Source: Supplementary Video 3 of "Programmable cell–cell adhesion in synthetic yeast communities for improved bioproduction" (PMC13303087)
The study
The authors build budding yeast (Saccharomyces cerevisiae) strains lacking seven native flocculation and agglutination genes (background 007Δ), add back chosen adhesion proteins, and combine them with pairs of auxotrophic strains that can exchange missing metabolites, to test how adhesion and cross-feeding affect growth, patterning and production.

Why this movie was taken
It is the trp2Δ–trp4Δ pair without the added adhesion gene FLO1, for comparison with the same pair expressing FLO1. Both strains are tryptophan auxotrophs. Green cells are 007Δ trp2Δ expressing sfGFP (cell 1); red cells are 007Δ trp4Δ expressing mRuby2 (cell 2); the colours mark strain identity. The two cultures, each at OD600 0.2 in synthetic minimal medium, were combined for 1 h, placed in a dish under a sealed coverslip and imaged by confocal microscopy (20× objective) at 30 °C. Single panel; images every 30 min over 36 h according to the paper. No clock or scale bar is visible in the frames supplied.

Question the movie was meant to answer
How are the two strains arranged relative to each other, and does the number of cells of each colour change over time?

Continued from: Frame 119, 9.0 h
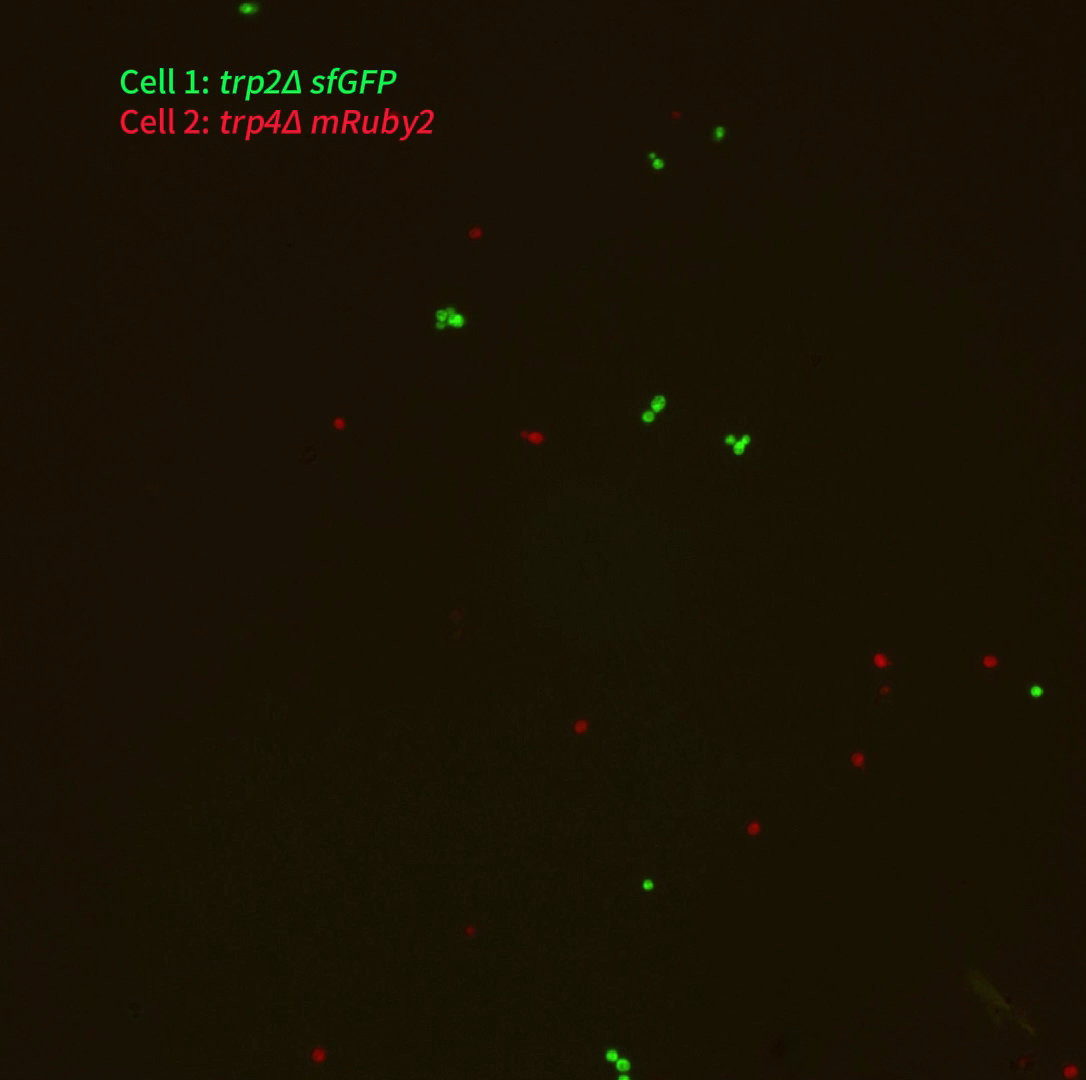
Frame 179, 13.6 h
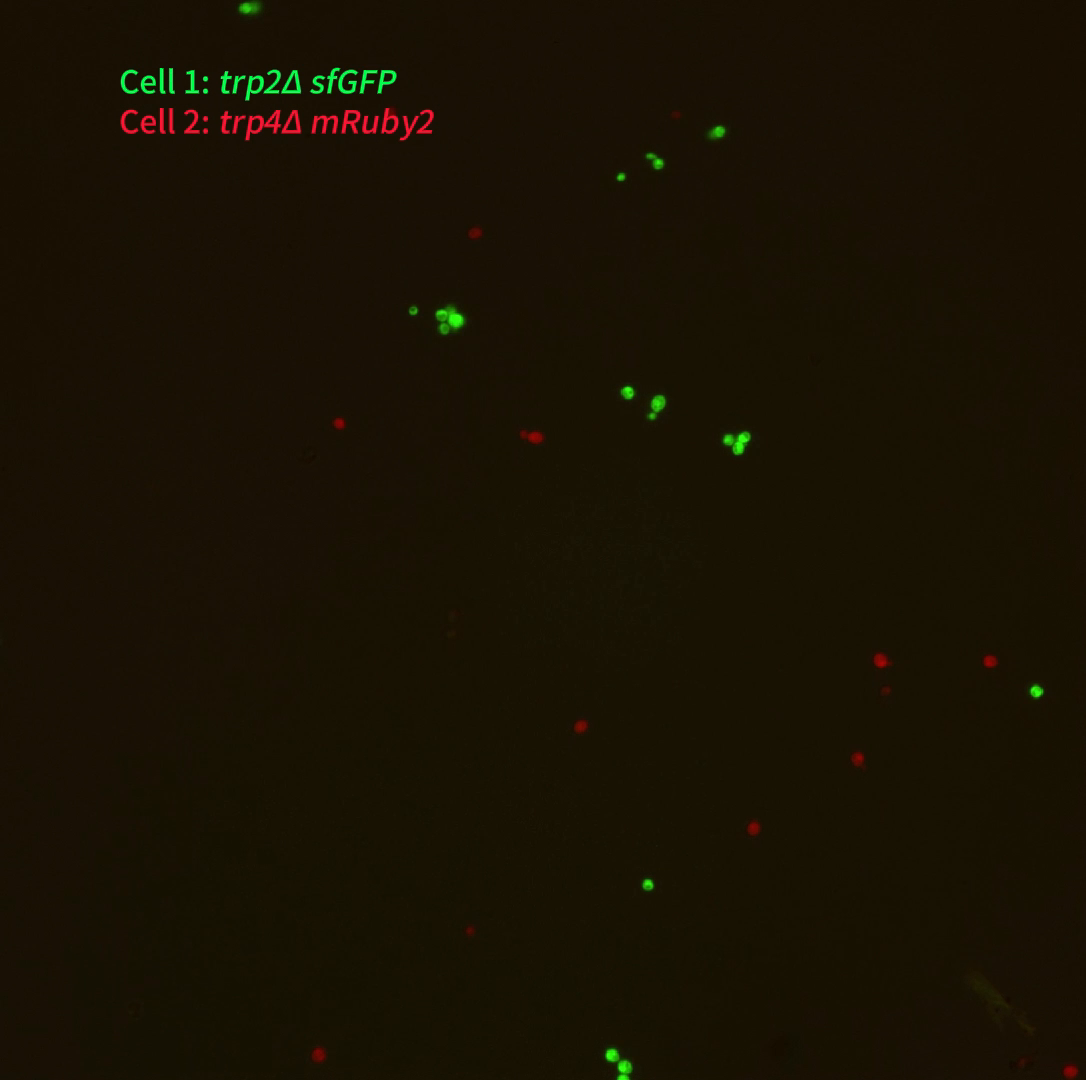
The trp2Δ population is now releasing daughters and starting new buds. The largest sfGFP-marked cell shows its next bud from about 10.0 h, while the first daughter is still attached, and frees that daughter only at about 11.3 h, roughly nine hours after it appeared as a bud. Yeast normally rebuds only after the previous division, so cytokinesis was probably finished by 10.0 h and the last hour or more reflects slow separation, not bud growth. The smaller budding cell sheds a body by 11.3 h while keeping a small one, and by 12.1 h a small cell lies beside the four-body group, probably a daughter from it. In the upper-right cell, a dim second body appears beneath it from about 10.4 h and grows. Release implies the septum was digested; in yeast, daughter-expressed Ace2 switches on chitinase and glucanases for this. Without flocculins, freed daughters slip several cell diameters away, all to the same side, so weak fluid flow probably carries them.

A second budding round makes carried-over tryptophan a weaker explanation and favours anthranilate supply, though nutrients from ruptured cells could contribute. The surviving trp4Δ cells neither bud further nor rupture, suggesting little tryptophan returns. The strains remain unattached.

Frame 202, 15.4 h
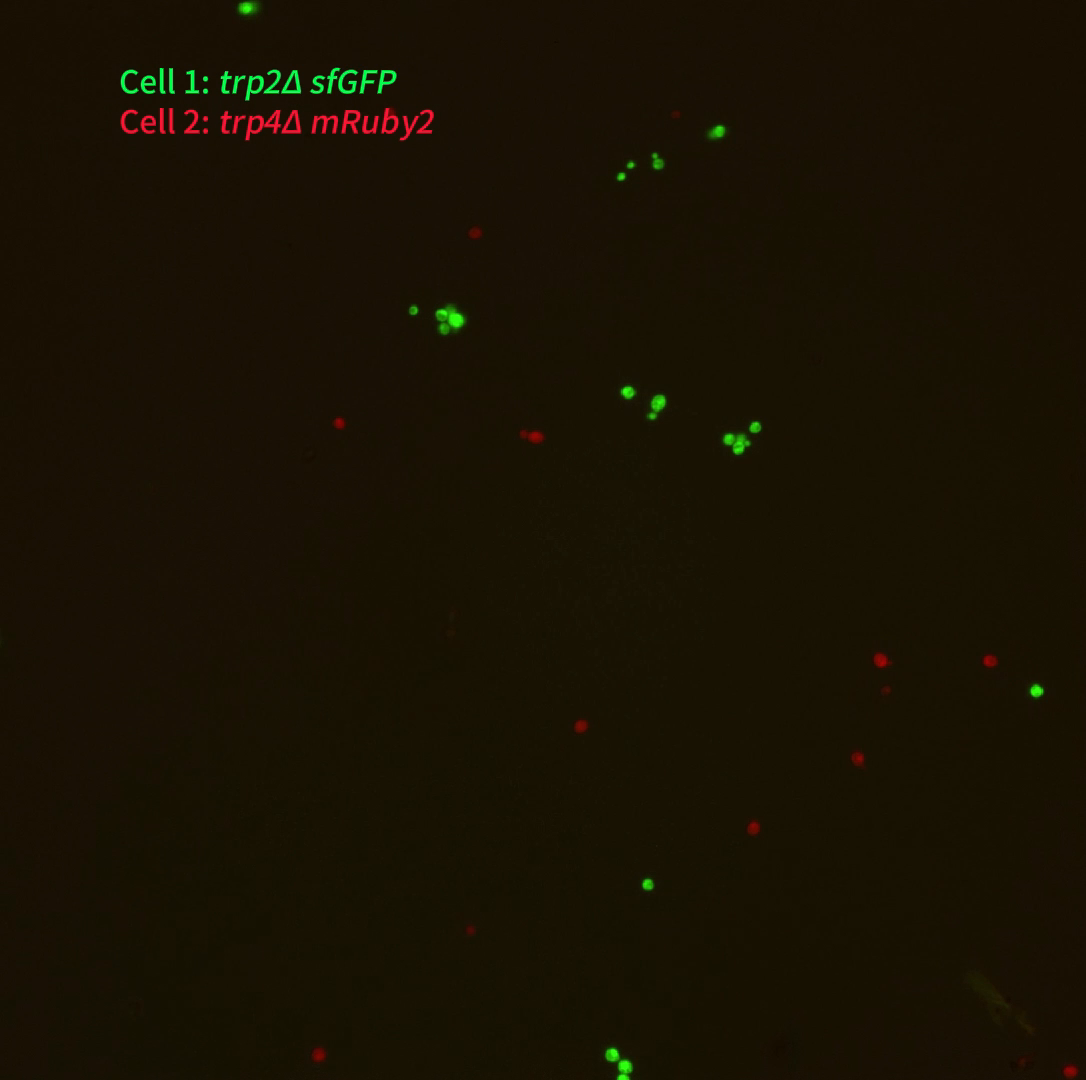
The trp2Δ strain frees two more daughters, both by about 14.2 h. The small budding cell releases another, about three hours after its last, and the mother already carries a small new bud. In the three-body group one daughter separates and exposes two bodies where it had sat: a dim one that is already large, so it had probably been hidden beneath the daughter, and a small one that persists and is probably a new bud. Such prompt rebudding is expected of mothers already above the Start size. The small daughter freed near 11.3 h still has no clear bud, consistent with growing slowly toward that threshold.

This daughter from the three-body group moves opposite to the earlier ones, so the one-directional flow I proposed is unlikely to explain all dispersal; local pushing or recoil at septum breakage may contribute.

Repeated rounds further favour continuing anthranilate supply over stored tryptophan. The surviving trp4Δ cells persist without growing buds, suggesting little tryptophan reaches them, although lost viability would look similar. The partners remain apart.

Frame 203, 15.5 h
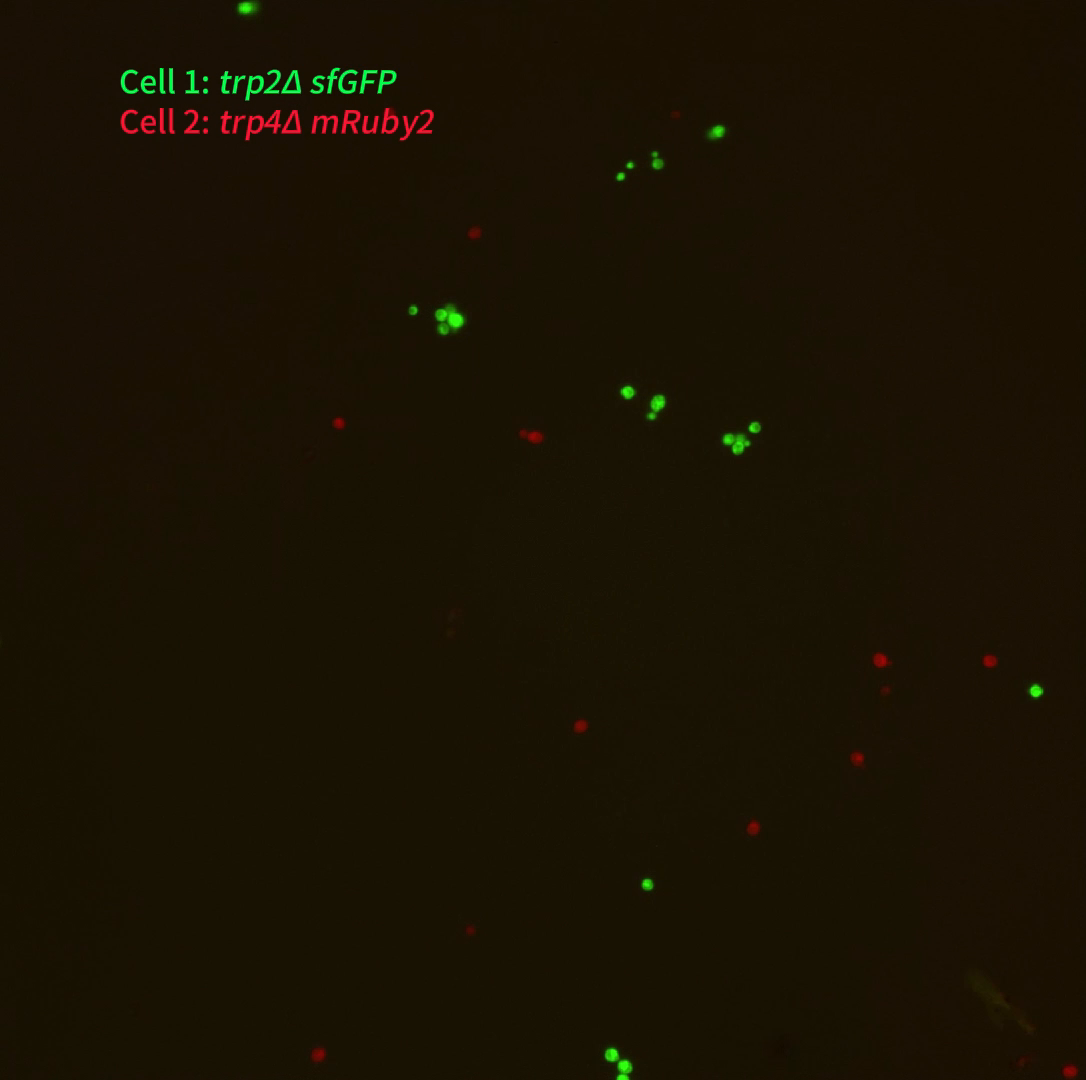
Neither strain completes a visible step over this single half-hour image: no cell body is gained, lost or released, which is expected when a division here takes hours. The small new body in the trp2Δ group that recently lost a daughter, and the bud on the largest cell, are still in place, which supports reading them as real buds. The mRuby2-marked trp4Δ cells also persist; one has a faint small projection, but it is unchanged and does not show growth.

The arrangement hints at how exchange works. The single sfGFP-marked trp2Δ cell closest to a trp4Δ cell has no visible bud, but it is not inactive: it is clearly larger than at the start and its sfGFP signal has risen by well over half, somewhat more than in the other isolated trp2Δ cell, which lies farther from any partner. If anthranilate supports this growth, closeness may help a cell gain mass, while the budding groups lying farther away suggest a pool diluted through the shared medium, with cell size and condition deciding who divides. Two cells are weak evidence, and the neighbour may not be leaking anthranilate.

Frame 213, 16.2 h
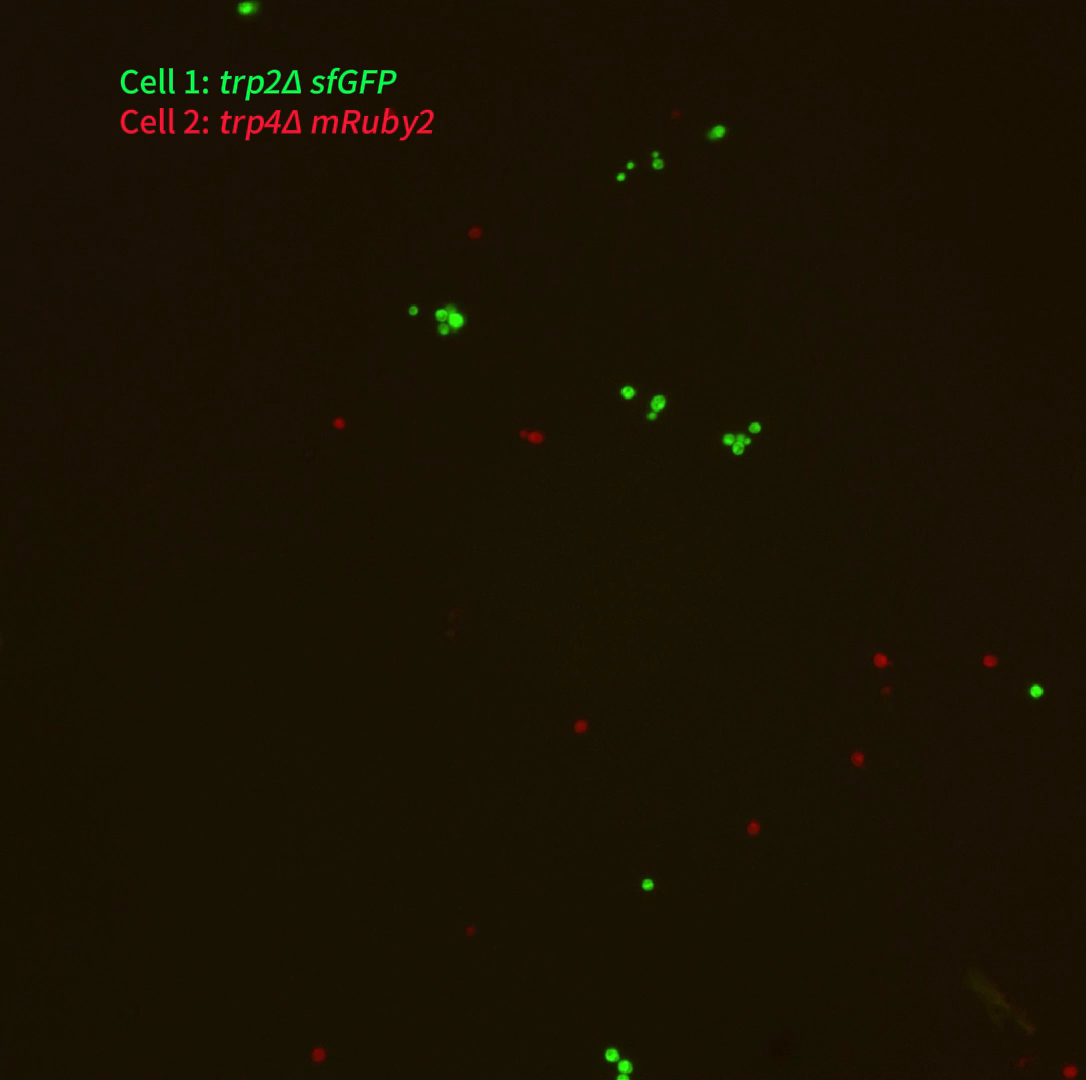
Neither strain completes a division over this one half-hour step. The sfGFP-marked trp2Δ cells keep all their buds without separating, and no single step shows obvious bud growth, while the mRuby2-marked trp4Δ cells neither bud nor lose further members.

The pause fits the slow pace of the trp2Δ cells rather than a new arrest. The largest cell has carried its present bud for about six hours, and its last daughter stayed attached for about nine. Yeast short of a natural nutrient such as phosphate usually lengthen mainly G1, before budding. Here buds also stay small for hours, suggesting that Start is passed but bud growth is then held back, probably by low tryptophan; slow septum digestion could prolong attachment further. Auxotrophs starved of their required nutrient often stop less tidily in G1 and lose viability faster, which might also relate to the earlier trp4Δ losses, although purine-starved ade8 yeast do arrest in G1 (PMC8780165).

With daughters free and partners unattached, the strains remain separate.

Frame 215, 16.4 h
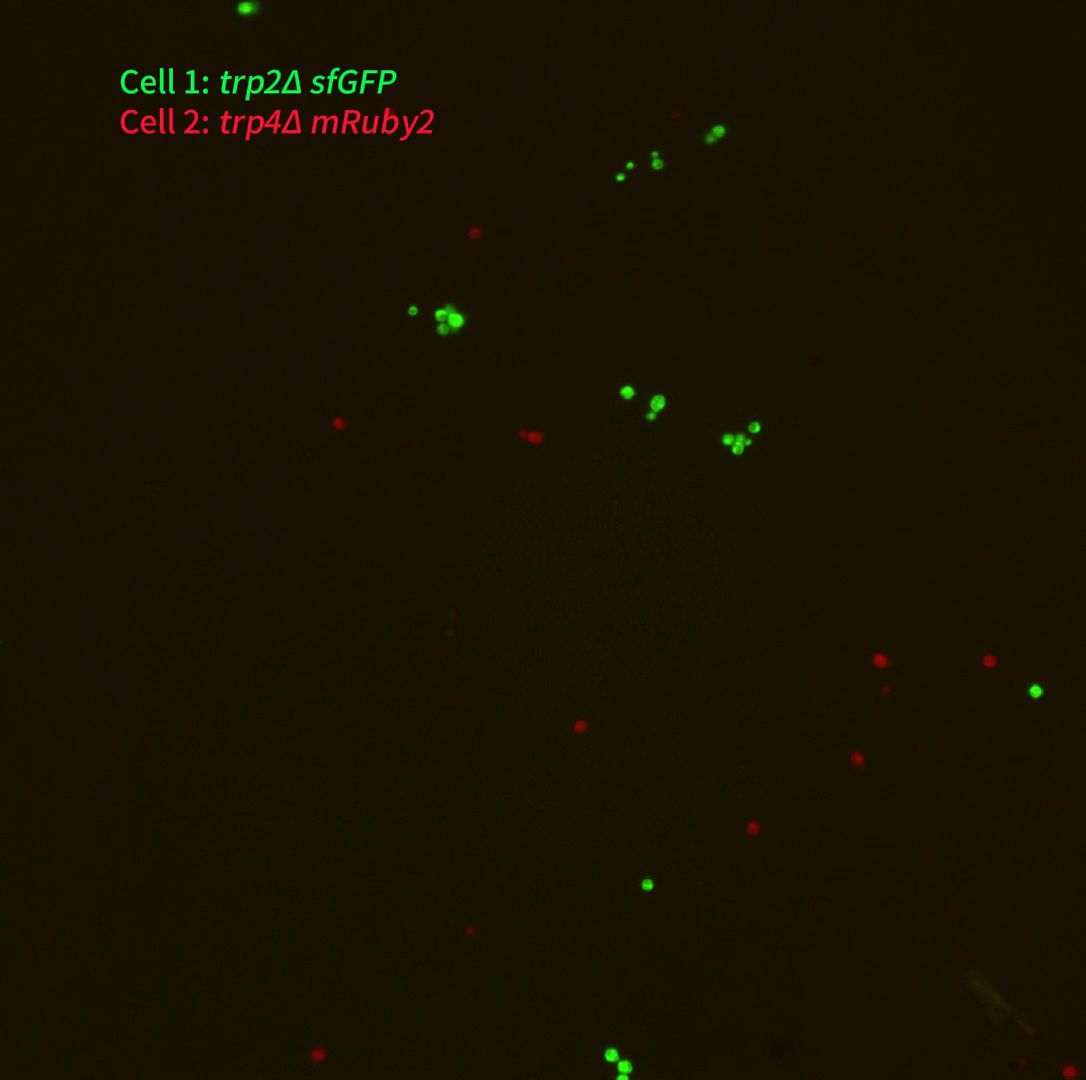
The trp2Δ strain reveals a well-grown second body, though probably not a new division. The upper-right trp2Δ cell, which had shown only a dim bulge beneath it since about 10.4 h, now appears as two touching sfGFP-marked bodies, the second dimmer and slightly smaller. Even well-fed yeast take about an hour or more to build a bud that size, and this is one half-hour step, so the body must already have existed and been partly hidden. The dim bulge enlarging over the preceding hours supports a bud that grew under its mother and has now turned sideways, as the loosely held pair did at 2.1 h. A small focus change may contribute, since vacuoles in other trp2Δ cells also look sharper. The septum may or may not be complete, because cytosolic sfGFP does not mark it.

Elsewhere, trp2Δ buds and the intact trp4Δ cells are unchanged, as expected over so short a time, and the strains remain apart. This adds another grower to the trp2Δ side without showing faster growth.

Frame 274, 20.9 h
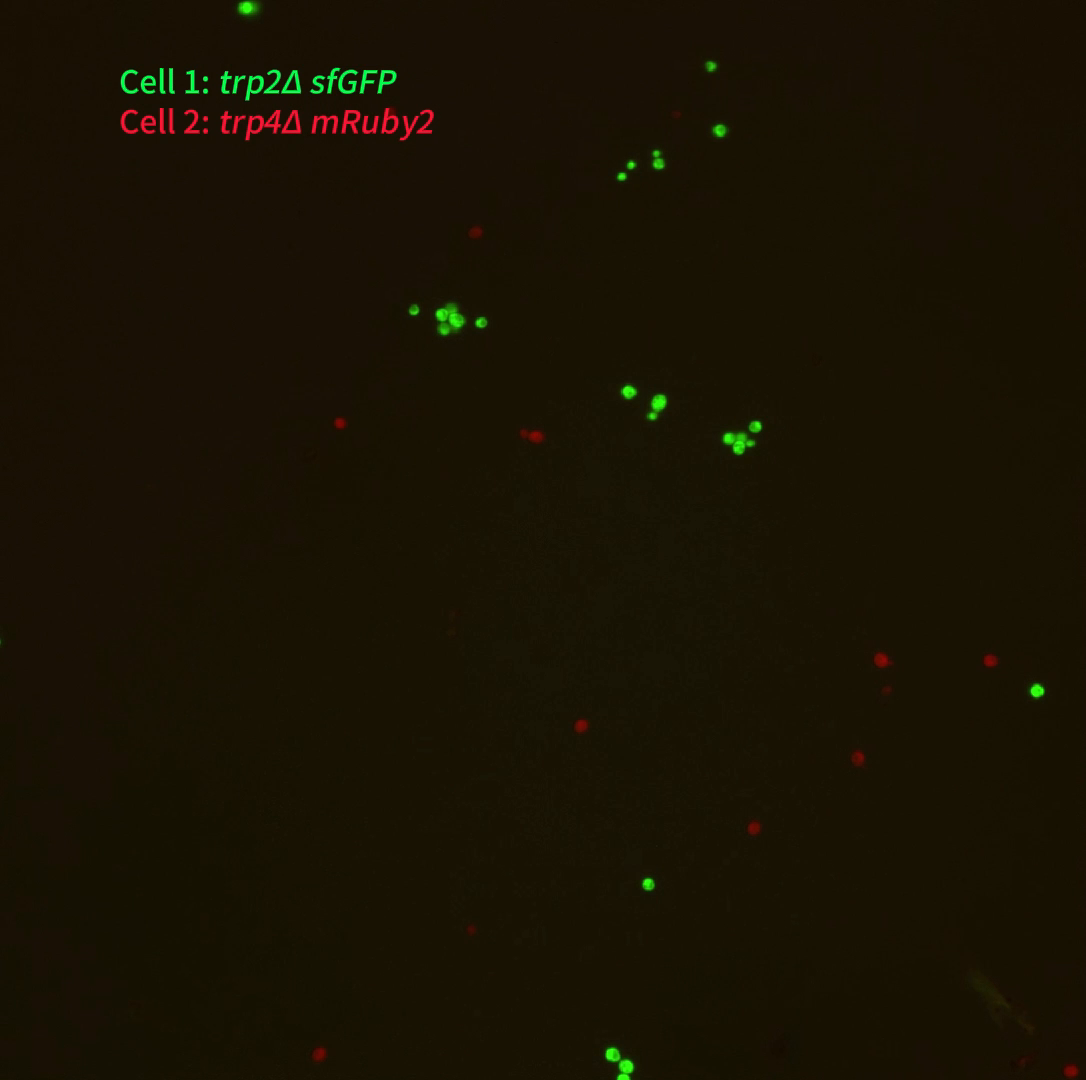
The trp2Δ strain finishes two separations and then stops releasing daughters, but it does not stop growing. By 17.2 h the upper-right pair has come apart, confirming that its second body was a well-grown daughter, and the large group near the middle has released a small cell. That group's brightest body dims as the small cell appears beside it, so the daughter probably lay over it and added its sfGFP signal. The upper-right daughter jumps farther away near 18 h, too late for septum recoil, so slight fluid movement probably carries this unbound cell.

No further daughter separates after that. The largest cell has held its present bud for over eleven hours, yet that bud slowly brightens, and the small bud in the former three-body group roughly doubles in apparent area. Unbudded trp2Δ cells and freed daughters also enlarge, and summed sfGFP in the field rises by about a fifth. New sfGFP needs tryptophan, so some supply continues, whether anthranilate, recycled protein or nutrients from ruptured cells. Division is therefore failing faster than growth, which light damage could also cause. The trp4Δ cells neither bud nor disappear, so the donor side is not expanding, and the strains remain apart.

